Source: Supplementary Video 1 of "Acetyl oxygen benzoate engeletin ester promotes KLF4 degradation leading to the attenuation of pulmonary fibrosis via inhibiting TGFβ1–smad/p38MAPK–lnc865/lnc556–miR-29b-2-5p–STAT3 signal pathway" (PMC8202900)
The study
The authors made a compound, AOBEE (acetyl oxygen benzoate engeletin ester), and test it in bleomycin-treated mice and in cultured mouse L929 fibroblasts activated with TGFβ1, following fibrotic proteins, proliferation, migration and the signalling involved.

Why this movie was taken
It appears to belong to the wound healing (scratch) assay. L929 cells in a 96-well plate were wounded with a scratcher and imaged automatically in an IncuCyte S3. It is a single panel of unlabelled, transmitted-light, grey images, with no fluorescent marker. The caption gives only the video number, and the frames carry no label. The three videos may be untreated, TGFβ1, and TGFβ1 plus AOBEE cells, but which condition this one shows is unsure; the paper also scratched cells given siRNAs against two lncRNAs (lnc865, lnc556). In the study, TGFβ1 was 5 ng/mL for 72 h and AOBEE 24 μg/mL. Frame interval, total time and scale are not stated. The first frame looks affected by video compression.

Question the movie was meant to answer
How do the fibroblasts move and how does the scratched area change over time in this condition?

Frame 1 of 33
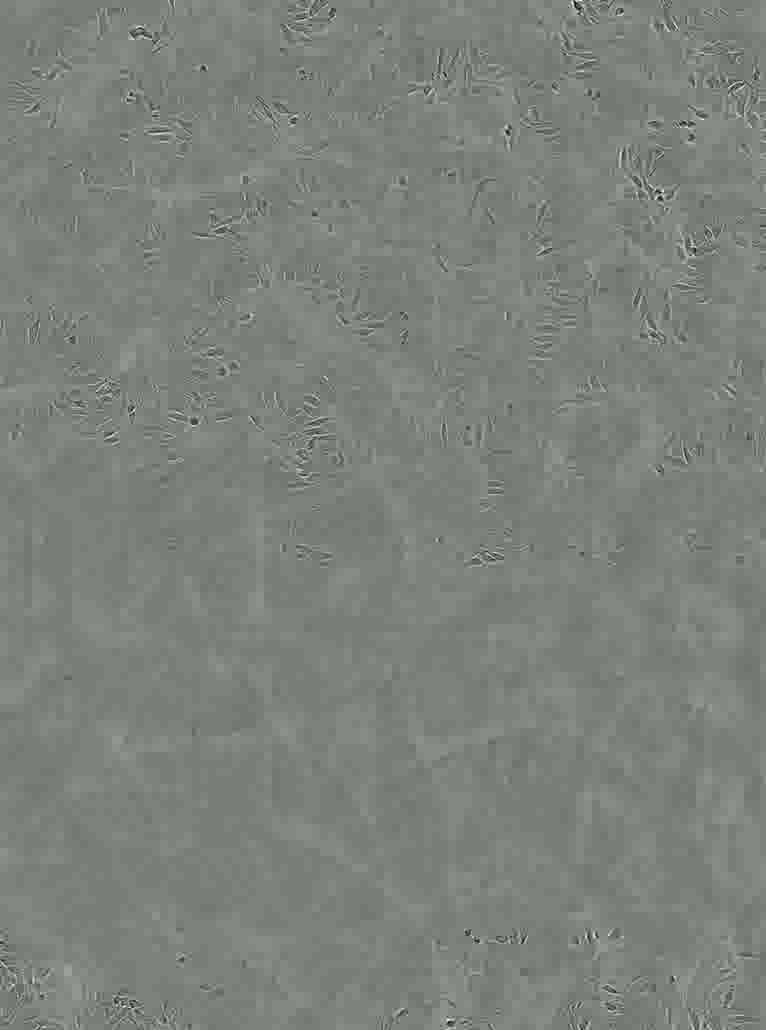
L929 fibroblasts, the connective-tissue cells that lay down and pull on matrix, have been cleared from a band of this culture, leaving two populations facing each other across bare plastic. A broad upper field of cells ends at one margin, and only the edge of the opposite population enters the frame at the bottom. The gap between them shows almost no cells, so closure has barely begun, if at all.

Fibroblasts at such an edge normally lose contact restraint on one side, polarise, extend actin-driven lamellipodia into the space, grip through integrin adhesions and pull their rear forward by myosin contraction. Unlike epithelia, they usually advance as loosely connected individuals rather than a tight sheet, and division behind the edge can also help fill the gap. In other work, TGFβ1 signalling through Smads and other pathways promotes the activated, matrix-producing state; AOBEE is being tested as a brake on it. Which condition this is remains unknown.

Compression has erased most of the cell detail, so neither the apparent gaps within the upper population nor the shape of its margin can be read as biology. The few surviving outlines look spindle-shaped, which suggests attached, spread cells, while a few compact, dark spots may be rounded, dividing or damaged cells.

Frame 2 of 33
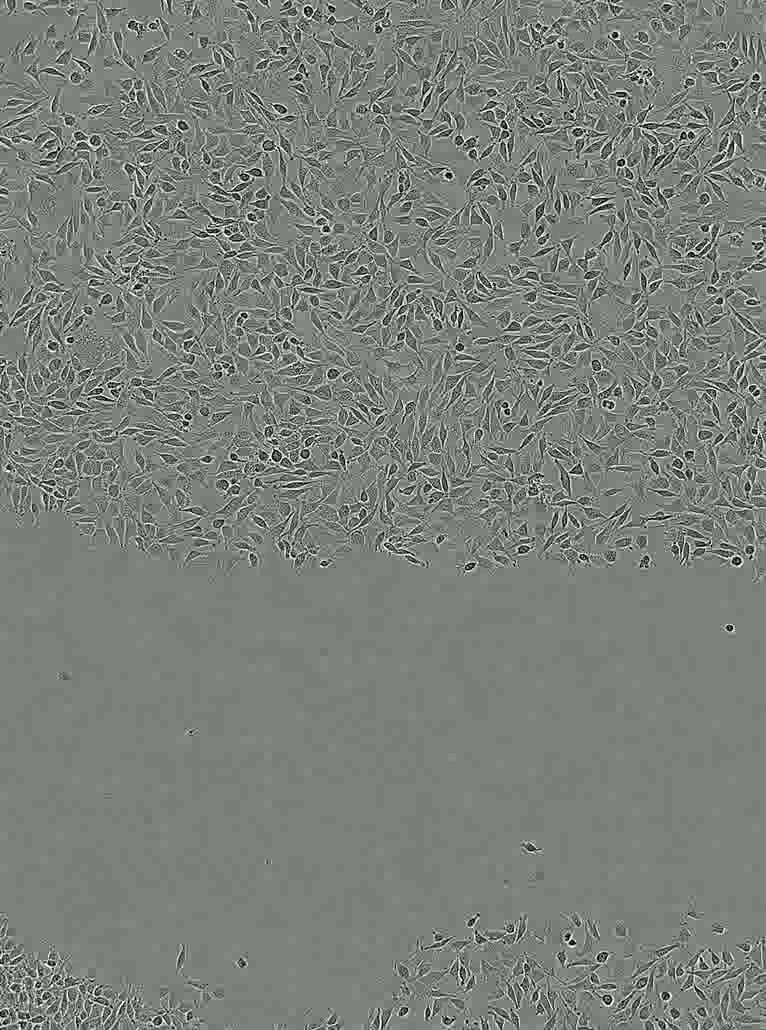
The fibroblasts form a dense, nearly confluent layer right up to the wound, and this is the real starting state of the assay. The empty band is about ten cell lengths across. The sudden apparent rise in cell number is recovery from compression, not growth or migration, since the upper margin lies about where it did before. That margin is fairly even; the opposite edge is the uneven one, with a deep bare recess.

Most cells are spindle-shaped or polygonal, so they are attached and spread. Neighbours align in small patches pointing in different directions, as crowded fibroblasts often do, and the front shows no consistent orientation toward the gap. Leader cells have therefore probably not yet polarised in numbers. Scattered round cells, some in close pairs, could be dividing, which would supply cells behind the edge, though loosely attached or dying cells can look similar. The few isolated bodies in the gap are probably scratch survivors or detached cells rather than pioneers.

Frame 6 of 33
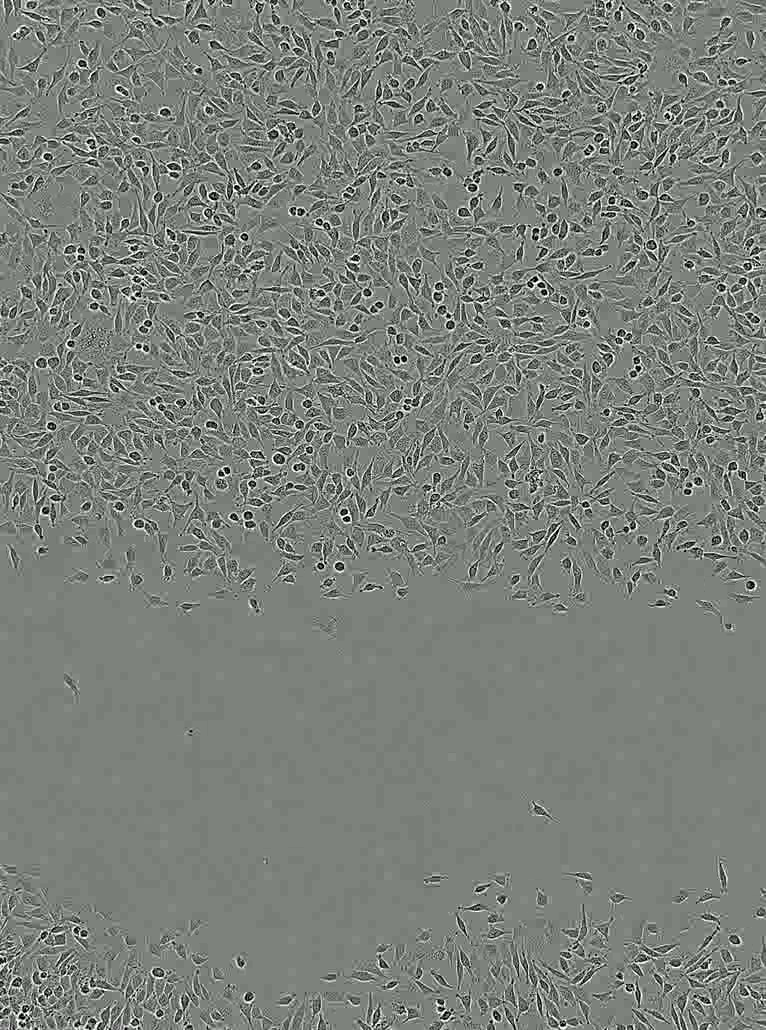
Both fronts are now moving into the wound, and the fibroblasts do so as loosely linked individuals. The upper margin barely shifted at first, then advanced about one to two cell lengths, its straight edge breaking into separated, often tapered cells. That lag probably reflects edge cells building polarity and new adhesions before net traction. The sparser part of the opposite population sent cells out sooner, perhaps because fewer neighbours restrained them, and its bare recess is filling in.

Behind the upper edge, round cells and tight doublets have become more common, many paired like newly separated daughters. Division is the likeliest reading, perhaps stimulated by fresh medium or growth factor; rounding from stress or death remains possible for some. Proliferation could therefore contribute to closure alongside migration.

At least two of the isolated bodies in the gap are live cells: one spread from a small spot, another crawled and changed shape. They are probably scratch survivors; a third, small and unmoving, is probably debris.

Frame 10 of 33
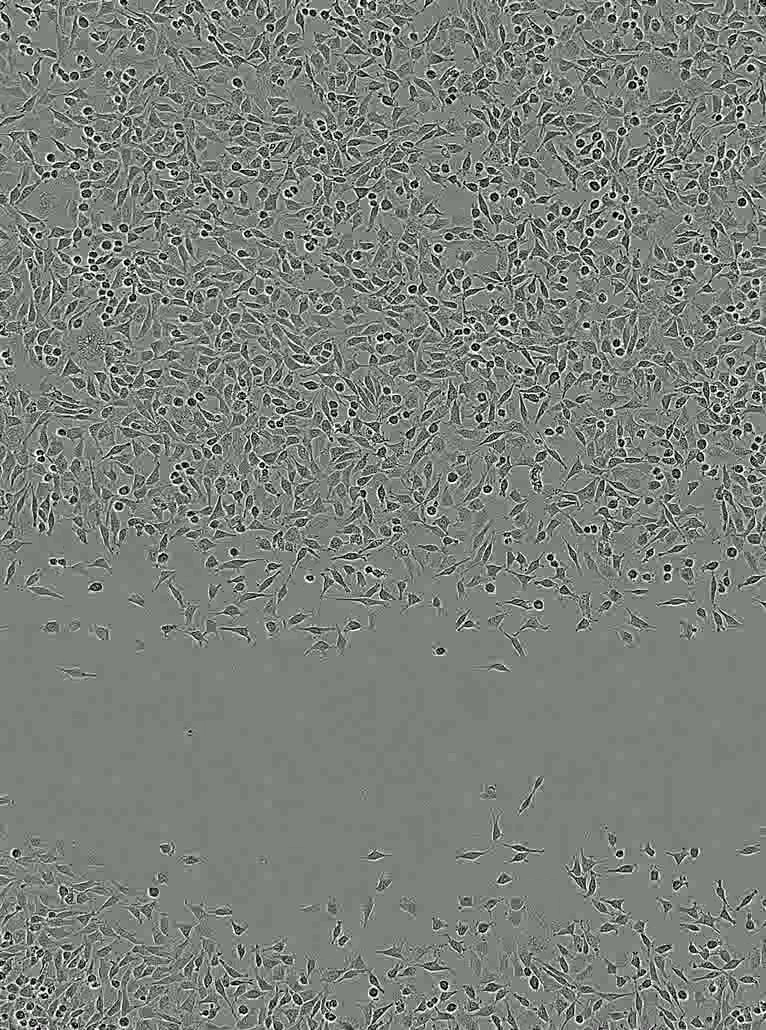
The fibroblasts are closing the wound by both migration and division, and division now has direct support. The isolated survivor nearer the opposite edge rounded up, became a tight pair, then respread as two spindle cells, a sequence that fits mitosis and is hard to explain by death. Many of the round cells and doublets in the crowded layer are therefore probably mitotic too, though not every one can be followed. Because this cell divided in open space, pressure from neighbours was not needed to put new cells there.

Both fronts advanced. The upper front moved another one to two cell lengths, mainly by scattering cells ahead of a dense layer whose own limit shifted little. Cells also dispersed across the opposite population's recess. Weak cell–cell adhesion and contact inhibition of locomotion probably favour this spreading. The other survivor reoriented with little net travel, so motility alone does not ensure directed progress; crowding behind the fronts may bias the others.

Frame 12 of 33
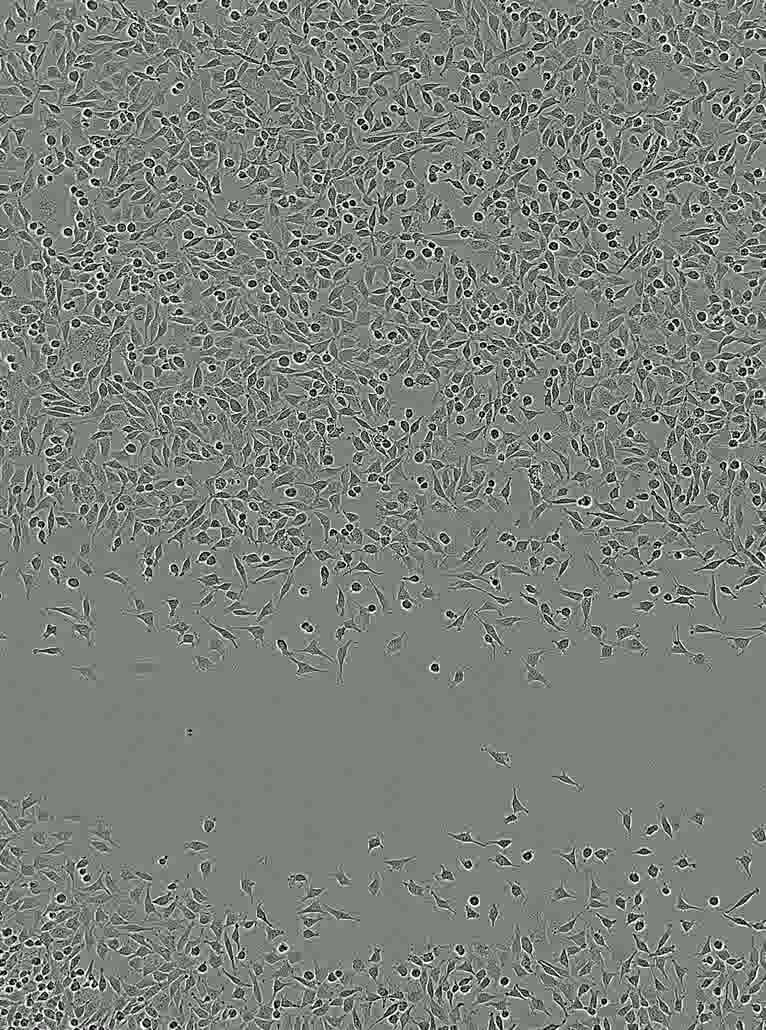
The fibroblasts keep closing the wound from both sides, and each front's outermost cells gain roughly one more cell length. Behind the upper front, the sparse zone is filling with cells, so recruits are probably following the pioneers out of the dense layer, joined by any daughters born there. The opposite population has also advanced where it is densest.

Direction remains loose. One of the forward cells near the opposite front crawled farther into the gap, while a nearby one ended up displaced mainly along it, and many edge cells lie oblique or parallel to the margin. This fits individual motility with repeated turning, biased outward by crowding, better than a polarised sheet pulled by leaders; a weak chemical cue cannot be excluded.

In the crowded layer, the pattern of round cells and doublets changes from frame to frame, consistent with brief mitotic rounding, although moving cells make individual tracking uncertain. The small body in the gap remains stationary, strengthening the debris reading.

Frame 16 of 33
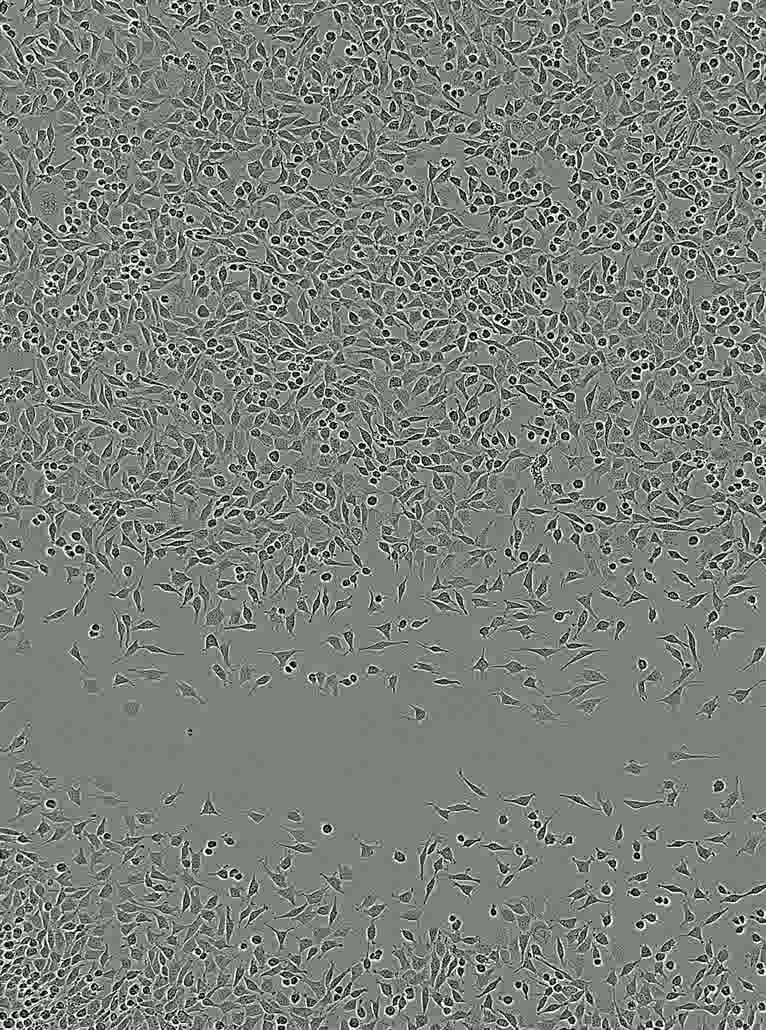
The fibroblasts are still closing the wound from both sides, but unevenly. Along one stretch, outermost cells of the two populations are now only a cell length or two apart, while elsewhere a broad bare strip remains. The forward cell nearest the middle appears to have kept crawling across the gap until it was among the upper front's pioneers, where its identity becomes uncertain. Scattered fibroblasts will therefore probably bridge the wound before the dense layers meet. The opposite population's recess is also filling with spread cells, so its reserve is dispersing forward.

In the crowded layer, compact round cells now often sit in groups of three to six. Related daughters dividing nearly in step could produce these, as could two neighbouring sister pairs. However, crowded L929 cells can also spread poorly, so my earlier reading of many round cells as mitotic needs caution: the count overstates division if daughters stay rounded. Some bare patches persist beside these groups, so local lack of space cannot be the whole explanation.

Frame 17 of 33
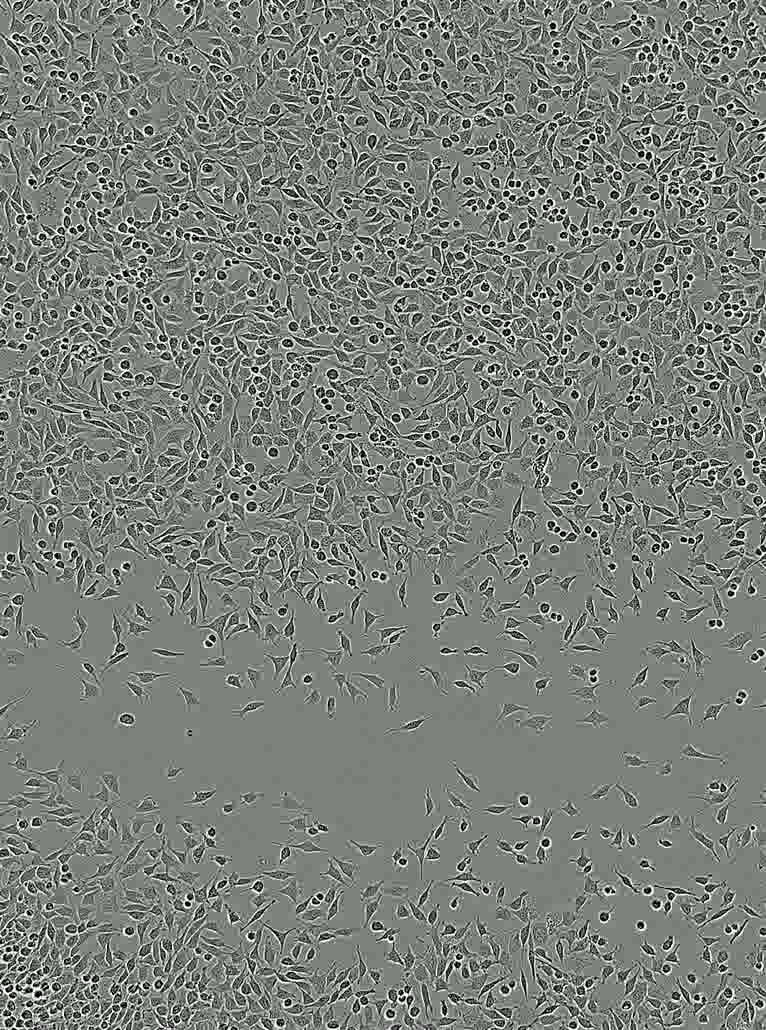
The fibroblasts narrow the gap only slightly over this interval, and the more telling change is in cell shape. At the upper front, a flat, thinly spread pioneer has become a large round cell almost in place, which fits mitotic entry: cells dismantle much of their adhesion and stiffen their cortex before dividing. Its daughters are not yet visible. Nearby, a row of compact cells has mostly given way to spread, tapered ones, probably the same cells re-adhering, while the central pioneer turns from multipolar to spindle-shaped with little travel.

In the crowded layer, by contrast, three cells of a row of four stay compact in nearly the same places, while the fourth is no longer round there. Individual mitotic rounding is usually brief, so this supports the caution that round cells overcount division. Daughters may respread more slowly among neighbours, perhaps with less free substrate to grip, although weak attachment or stress could also hold them round.

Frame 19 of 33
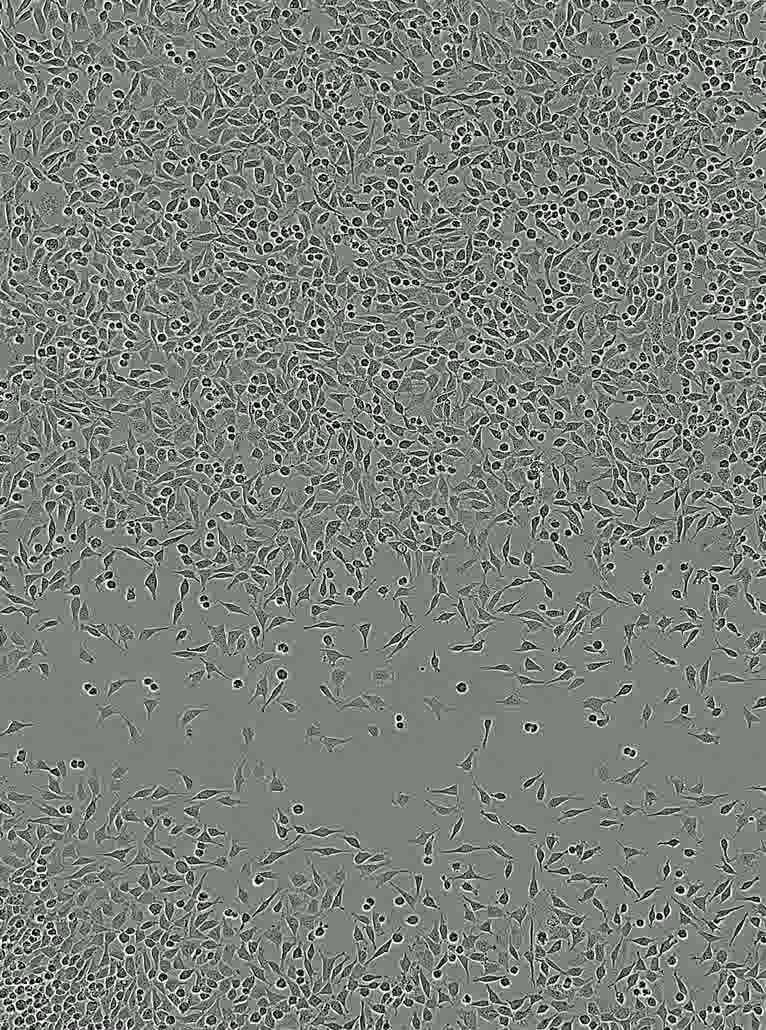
The fibroblasts are dividing inside the wound itself while the two fronts begin to interlock. The spindle-shaped pioneer near the middle rounded up and then became a tight doublet almost in place, which fits mitosis. The large round cell from frame 17 is gone, and two flat cells sit side by side at its position, probably its respread daughters. Several other new doublets lie among the scattered pioneers, so cells can cycle here while colonising open plastic. Each division pauses a cell's crawling but leaves two cells to occupy the gap.

Spindle cells from the opposite population now reach the level of the upper front's outermost cells, so the margins overlap along part of the wound; a bare pocket remains beside it. In the crowded layer, some compact clusters persist while open-space daughters appear to respread quickly. That contrast suggests crowding slows spreading, although weaker adhesion there could do the same.

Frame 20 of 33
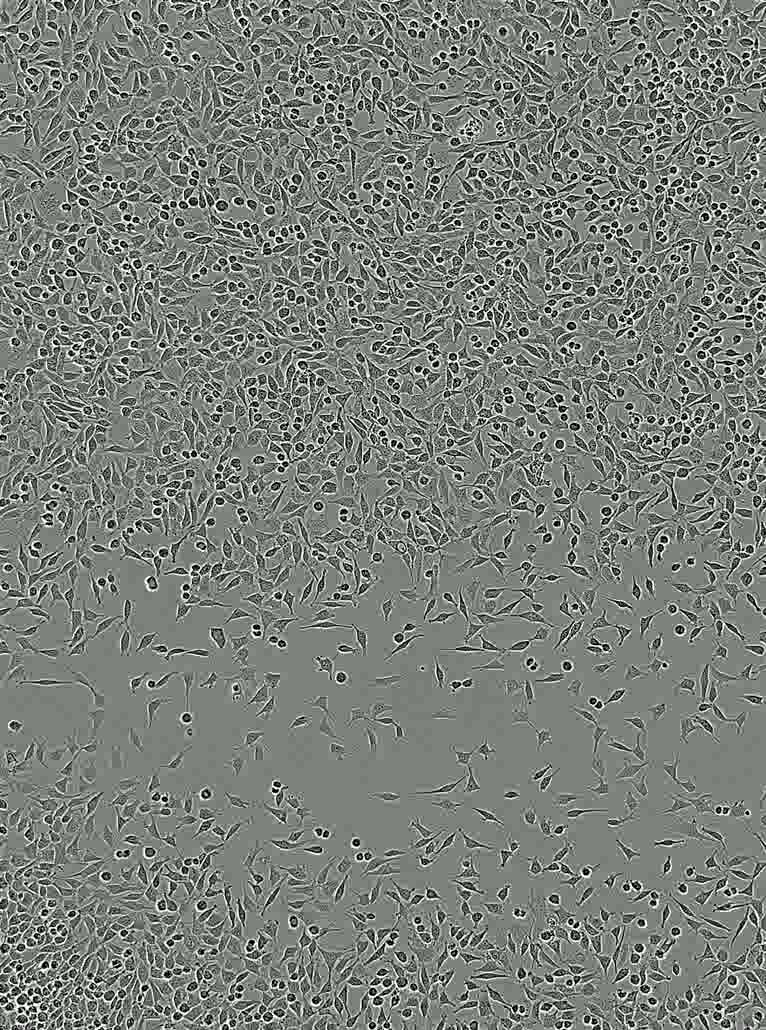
Several fibroblasts in the wound complete division and return to crawling shape, while net closure over this interval is small. The central pioneer's tight doublet is gone, and flat, spread cells lie at its position, probably including both daughters. Another doublet nearer the opposite population has likewise given way to two spread cells, and a single round cell close by is now a doublet. This order of rounding, pairing and respreading strengthens the case for mitosis in open space, and suggests that daughters rebuild their adhesions within about one frame interval.

New round cells appear among other pioneers, so divisions remain staggered. The bare pockets persist between the interlocking fronts, probably because cells still turn often.

In the crowded layer, many compact groups remain, though their membership is hard to follow. One cluster there, a tight group of separate round cells at frame 19, now looks bubbly and fragmented. Its cells may be heaped on one another, or one may be blebbing during death; a single frame cannot decide.

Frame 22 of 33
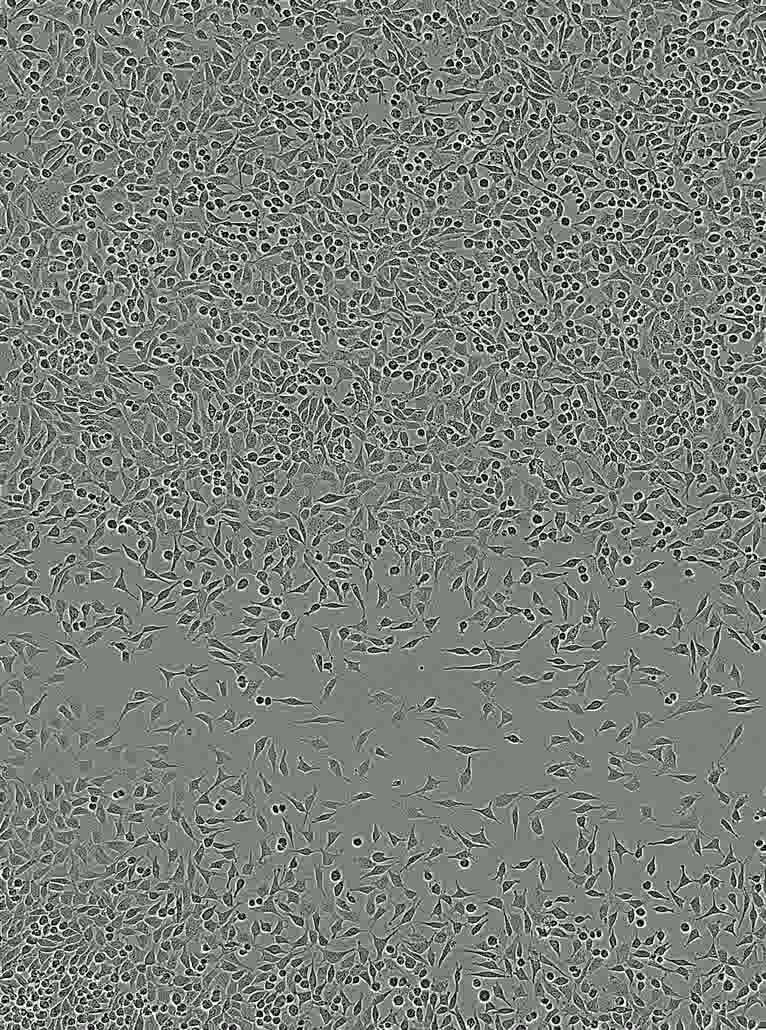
The fibroblasts are now colonising the wound throughout, less by either dense margin advancing than by dispersed cells filling what lies between. The pocket beside the interlocked fronts, nearly empty before, now holds spread spindle and triangular cells, and the bare strip on the other flank is also being occupied. The upper layer's dense limit has moved little by comparison.

Fewer cells in the gap are round than at frame 20, and more are flat or tapered. Most recent divisions there have probably finished, leaving daughters that re-adhere and crawl apart. A few new doublets show that cycling continues. Many gap cells lie parallel to the margins, so filling still looks like undirected spreading into free space rather than a coordinated march.

In the crowded layer, compact groups remain common. Where the cluster looked bubbly at frame 20, separate bright-rimmed round cells again sit in a tight group. This favours round cells heaped together over one dying cell breaking up, though death of a single member cannot be excluded.

